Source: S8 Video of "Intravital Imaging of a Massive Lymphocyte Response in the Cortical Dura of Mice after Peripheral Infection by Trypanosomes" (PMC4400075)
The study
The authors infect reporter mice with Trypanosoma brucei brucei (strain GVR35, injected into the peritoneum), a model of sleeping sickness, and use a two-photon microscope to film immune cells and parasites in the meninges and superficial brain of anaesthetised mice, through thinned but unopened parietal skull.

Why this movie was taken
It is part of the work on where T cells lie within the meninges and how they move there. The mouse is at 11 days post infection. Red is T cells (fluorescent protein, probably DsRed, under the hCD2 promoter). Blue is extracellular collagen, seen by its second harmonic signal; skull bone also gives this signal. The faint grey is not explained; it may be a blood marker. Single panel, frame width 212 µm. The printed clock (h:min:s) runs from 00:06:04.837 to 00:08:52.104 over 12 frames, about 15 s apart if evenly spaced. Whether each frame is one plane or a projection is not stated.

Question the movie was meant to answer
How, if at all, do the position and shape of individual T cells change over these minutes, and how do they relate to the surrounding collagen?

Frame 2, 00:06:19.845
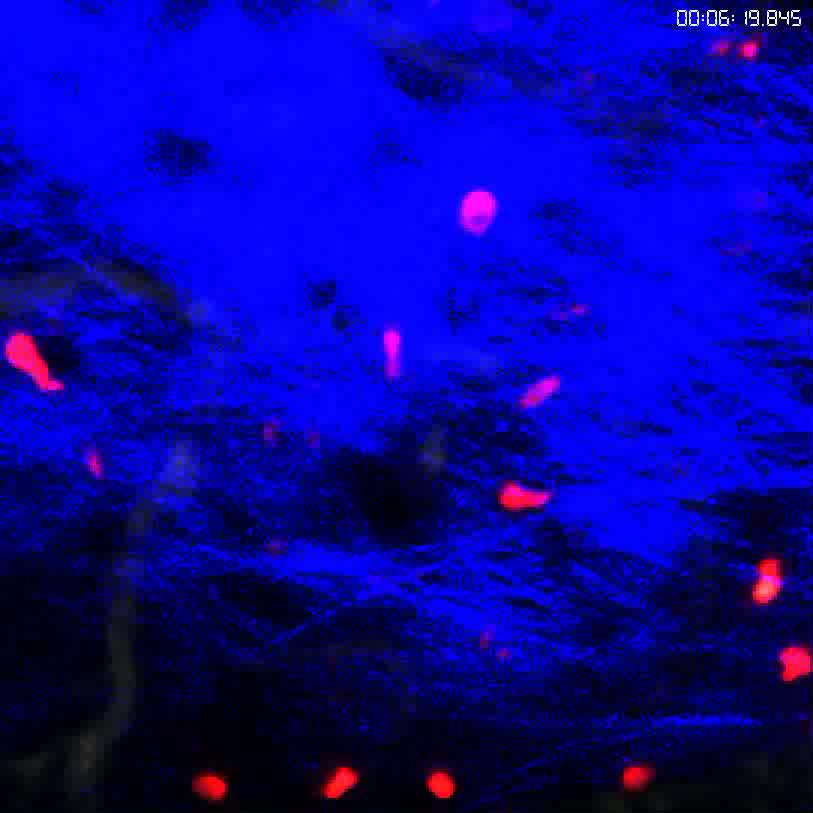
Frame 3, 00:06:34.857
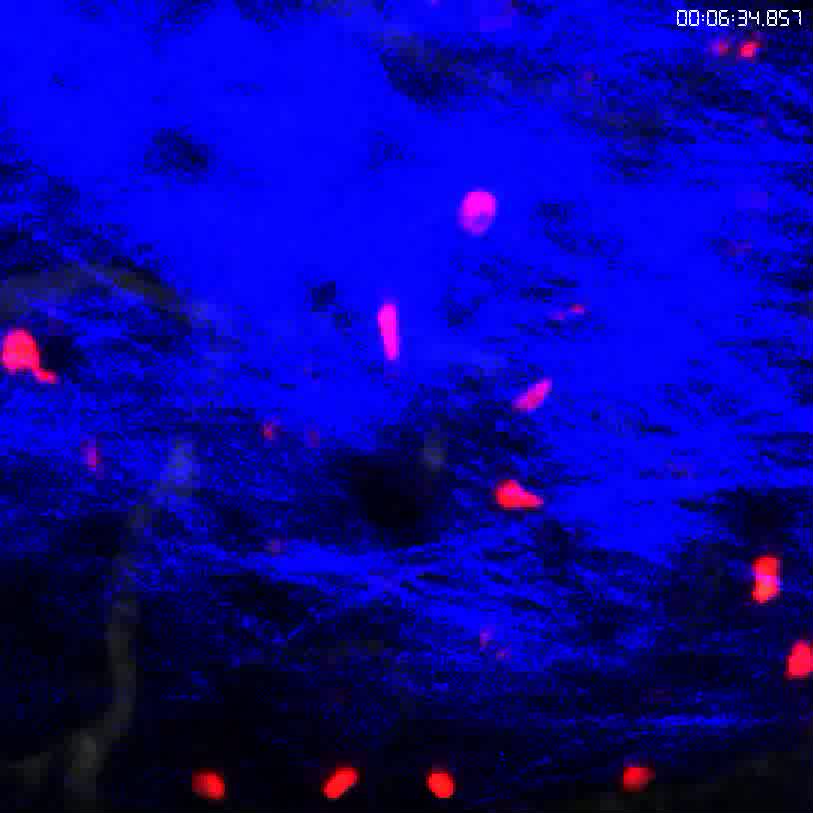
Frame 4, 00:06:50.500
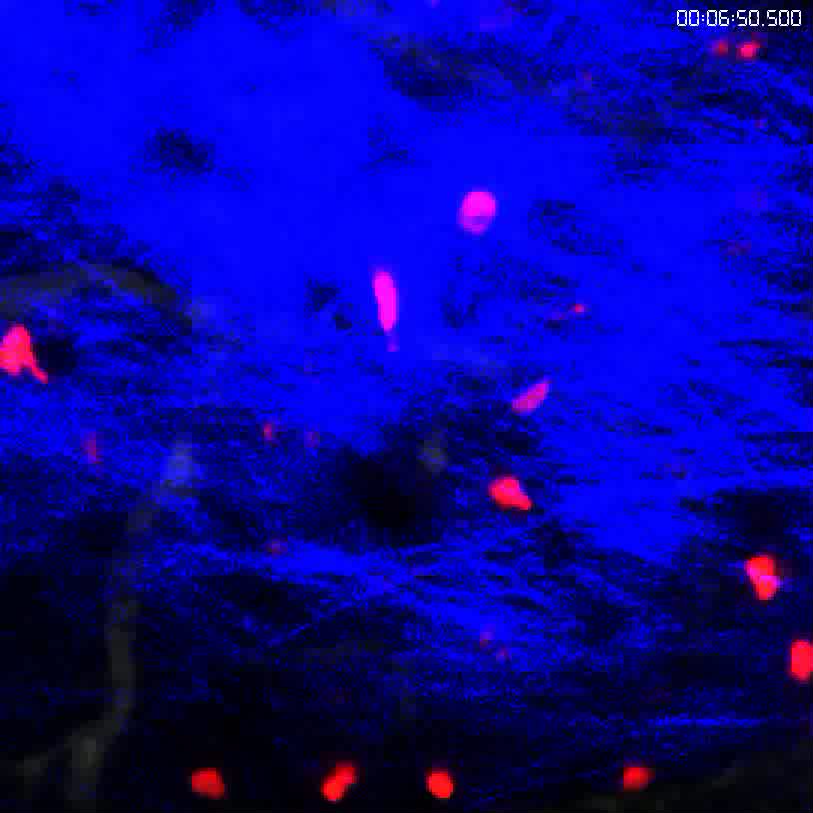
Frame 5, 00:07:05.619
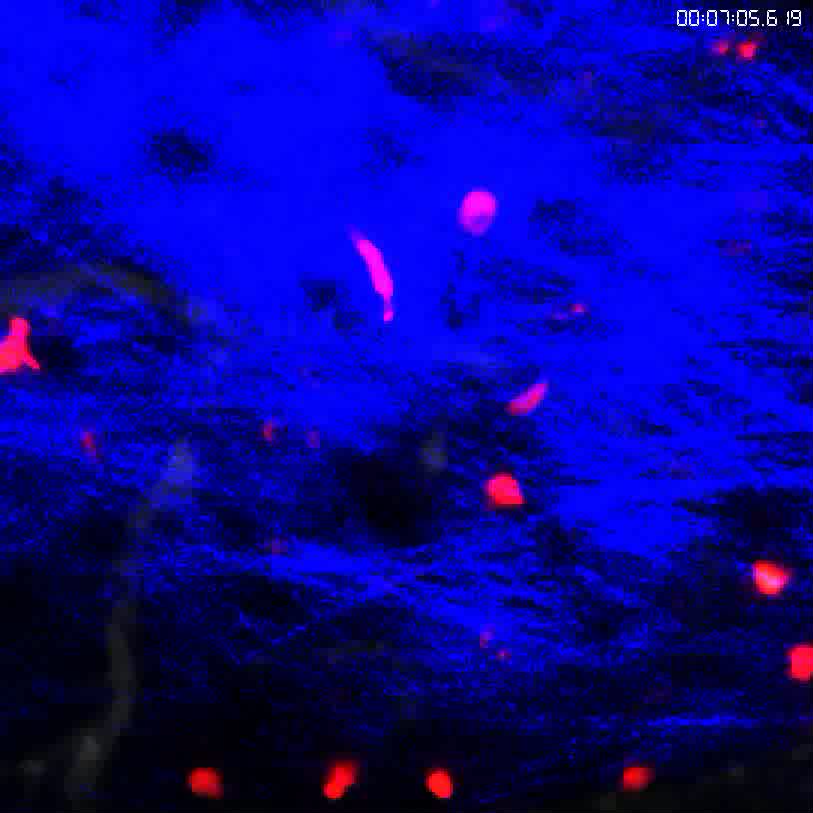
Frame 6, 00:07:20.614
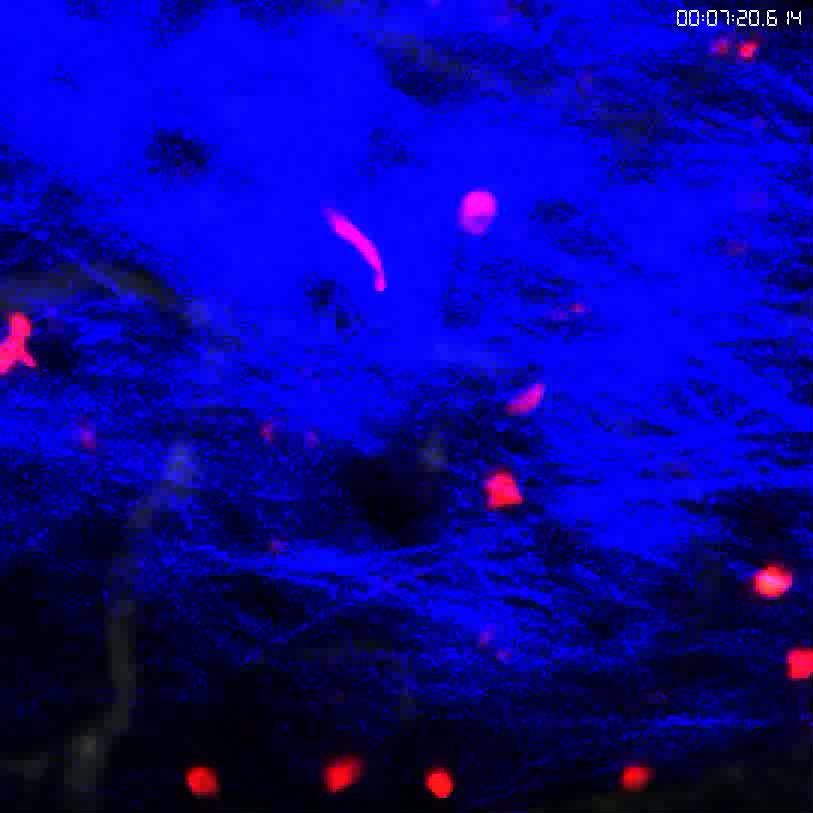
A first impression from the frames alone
One T cell runs about four times faster than any other, along a smooth arc that its rear retraces. Seen: the runner holds about 30-35 µm per minute from frames 4 to 9. The next fastest cells reach about 8 µm per minute. The runner turns steadily in one sense, and its rear passes through positions its front occupied. Known: T cells in lymph nodes average somewhat above 10 µm per minute (PMC4865483), and dural T cells in this infection appear to move in spaces unrelated to blood vessels (PMC5595162). Inference: the gap in speed suggests a different mode or compartment, such as a curved gap between collagen layers, an unmarked lymphatic, or a channel in bone, since bone adds to the same signal. Free steering by a flexible cell would leave the same trace, and this is one cell.

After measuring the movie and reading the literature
One fast T cell slips through meningeal collagen
In the brain's outer membrane of one infected mouse, one immune cell stretched out and ran along a smooth curve about four times faster than its fastest well-tracked neighbour; the authors already pointed this cell out, and the film cannot show whether it used a hidden channel.

Untested first: the movie cannot show whether a gap or channel lies under the runner's path, because collagen there is saturated. Nor can it show reuse of the path, since one cell is followed for under three minutes.

T cells crawl by pushing out a front and dragging a narrow rear, and they alternate pauses with runs. The question is whether this runner is such a run or evidence of a special route.

The observation holds for one cell. The field does not drift. The runner moves at 32-36 µm/min in 5 of 5 steps from frame 4 to 9, while 0 of 10 sizeable neighbours tracked throughout average more than 8.2 µm/min. Its centroids fit a circle of 38 µm radius within 0.9 µm. Its rear lies within 1.5 µm of the front's path in 7 of 9 frames; the two early exceptions are 6.3 and 2.1 µm away. Its brightness rises and falls, so it enters and leaves the imaged depth, and the first and last three frames should not be used for speed.

Is it a separate mode? In S9, also at 11 days, speeds run continuously up to 23 µm/min, and 0 of 333 tracks reach the runner's speed. The same tracker recovered 21 of 30 artificial cells at 34 µm/min, so some fast cells could be missed. This makes such speed rare. It does not show a continuous range up to 34, and it does not show a second class. The runner also exceeds the example traces of Fig 8. Against that, its neighbours are slow for this stage, where the paper's mean is 9.8 µm/min. A rear that follows the front and a steady turn are what a flexible elongated cell would leave anyway (inference; not compared with slow cells).

The authors already present this cell. The legend describes a T cell apparently squeezing between collagen fibres, and Fig 5A arrows it. They report a fastest spurt of 30.1 µm/min over 40 s, which may be this cell, and cells that stop and then move fast. I did not find the arc or the retracing described.

Elsewhere, T cells show speed coupled to straightness, intermittent fast straight runs in inflamed lung and squeezing through existing collagen gaps.

Best reading, about 72%: an ordinary fast, persistent run between collagen fibres. A reusable curved gap stays possible; a vessel or bone channel is less likely. An hour of fast stacks with unsaturated collagen, asking whether a second cell repeats the arc, would decide.

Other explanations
(1) A preformed curved gap between collagen layers that speeds cells up and would be reused: about 15%. For: arc of nearly constant radius, narrow body, speed outside the range of 10 neighbours and 333 S9 tracks. Against: 1 cell only; no dip in collagen, though the signal is saturated so the test is uninformative. It shades into the main reading, because squeezing between fibres uses some gap. (2) Unmarked lymphatic, blood vessel or bone channel: about 6%. For: bone adds to the same signal; dural lymph vessels are known. Against: no vessel outline in the faint grey signal along the arc by eye; free flow would be far faster (a rolling cell in this paper moves 19 µm per second). Crawling on a vessel wall is not excluded. (3) Drift, splice or two different cells: under 2%; drift 0.1 px or less, and 39-66% of each mask in frames 2-10 overlaps the previous mask. (4) Speed inflated by the cell entering or leaving the depth: about 2% for frames 4-7, where front and rear both advance at 29-46 µm/min; it does distort the first and last three frames. About 3% is left for causes not considered.

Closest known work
Nearest: PMC4400075 (source, opened): same cell arrowed as squeezing through collagen, and a fastest spurt of 30.1 µm/min over 40 s. What is left as new is only measurement on 1 cell: the speed held for 76 s, the 38 µm arc and the rear following the front. PMC5595162 (opened, keyword passages): same group's protocol; dural T cells appear to move in spaces unrelated to vessels; lacunae and lymph vessels mentioned; no fast cell found in the passages read. PMC7237209 (opened, passages): zebrafish T cells, faster cells turn less along one continuous axis, also in mouse T cell data; other tissue. PMC5647329 (opened, passages): effector T cells in inflamed lung switch between confined and nearly straight fast migration guided by vessels; a small high-speed fraction; other tissue and guide. PMC2276041 (opened, passages): review; T cells squeeze through existing gaps in 3D collagen and follow bundles; mostly in vitro. PMC4865483 (opened, passages): lymph node T cells average above 10 µm/min. Not opened, listing only: PMC7393769 (T cells use matrix as scaffold in skin), PMC11775313 (skull-meninges channels).

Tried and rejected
First S9 tracker: maximum 18.4 µm/min, but it recovered only 1 of 12 implanted fast cells, so its result is dropped; the rebuilt tracker recovered 21 of 30 at 34 µm/min and 23 of 30 at 20 µm/min. Search for a dark gap in collagen along the arc: saturated, uninformative. S11 and S12 as speed sources: not measurable. Linking the S5 Fig outlier to this cell: left open. My earlier wording that S9 shows no separate fast class is withdrawn: S9 is continuous only up to 23 µm/min.

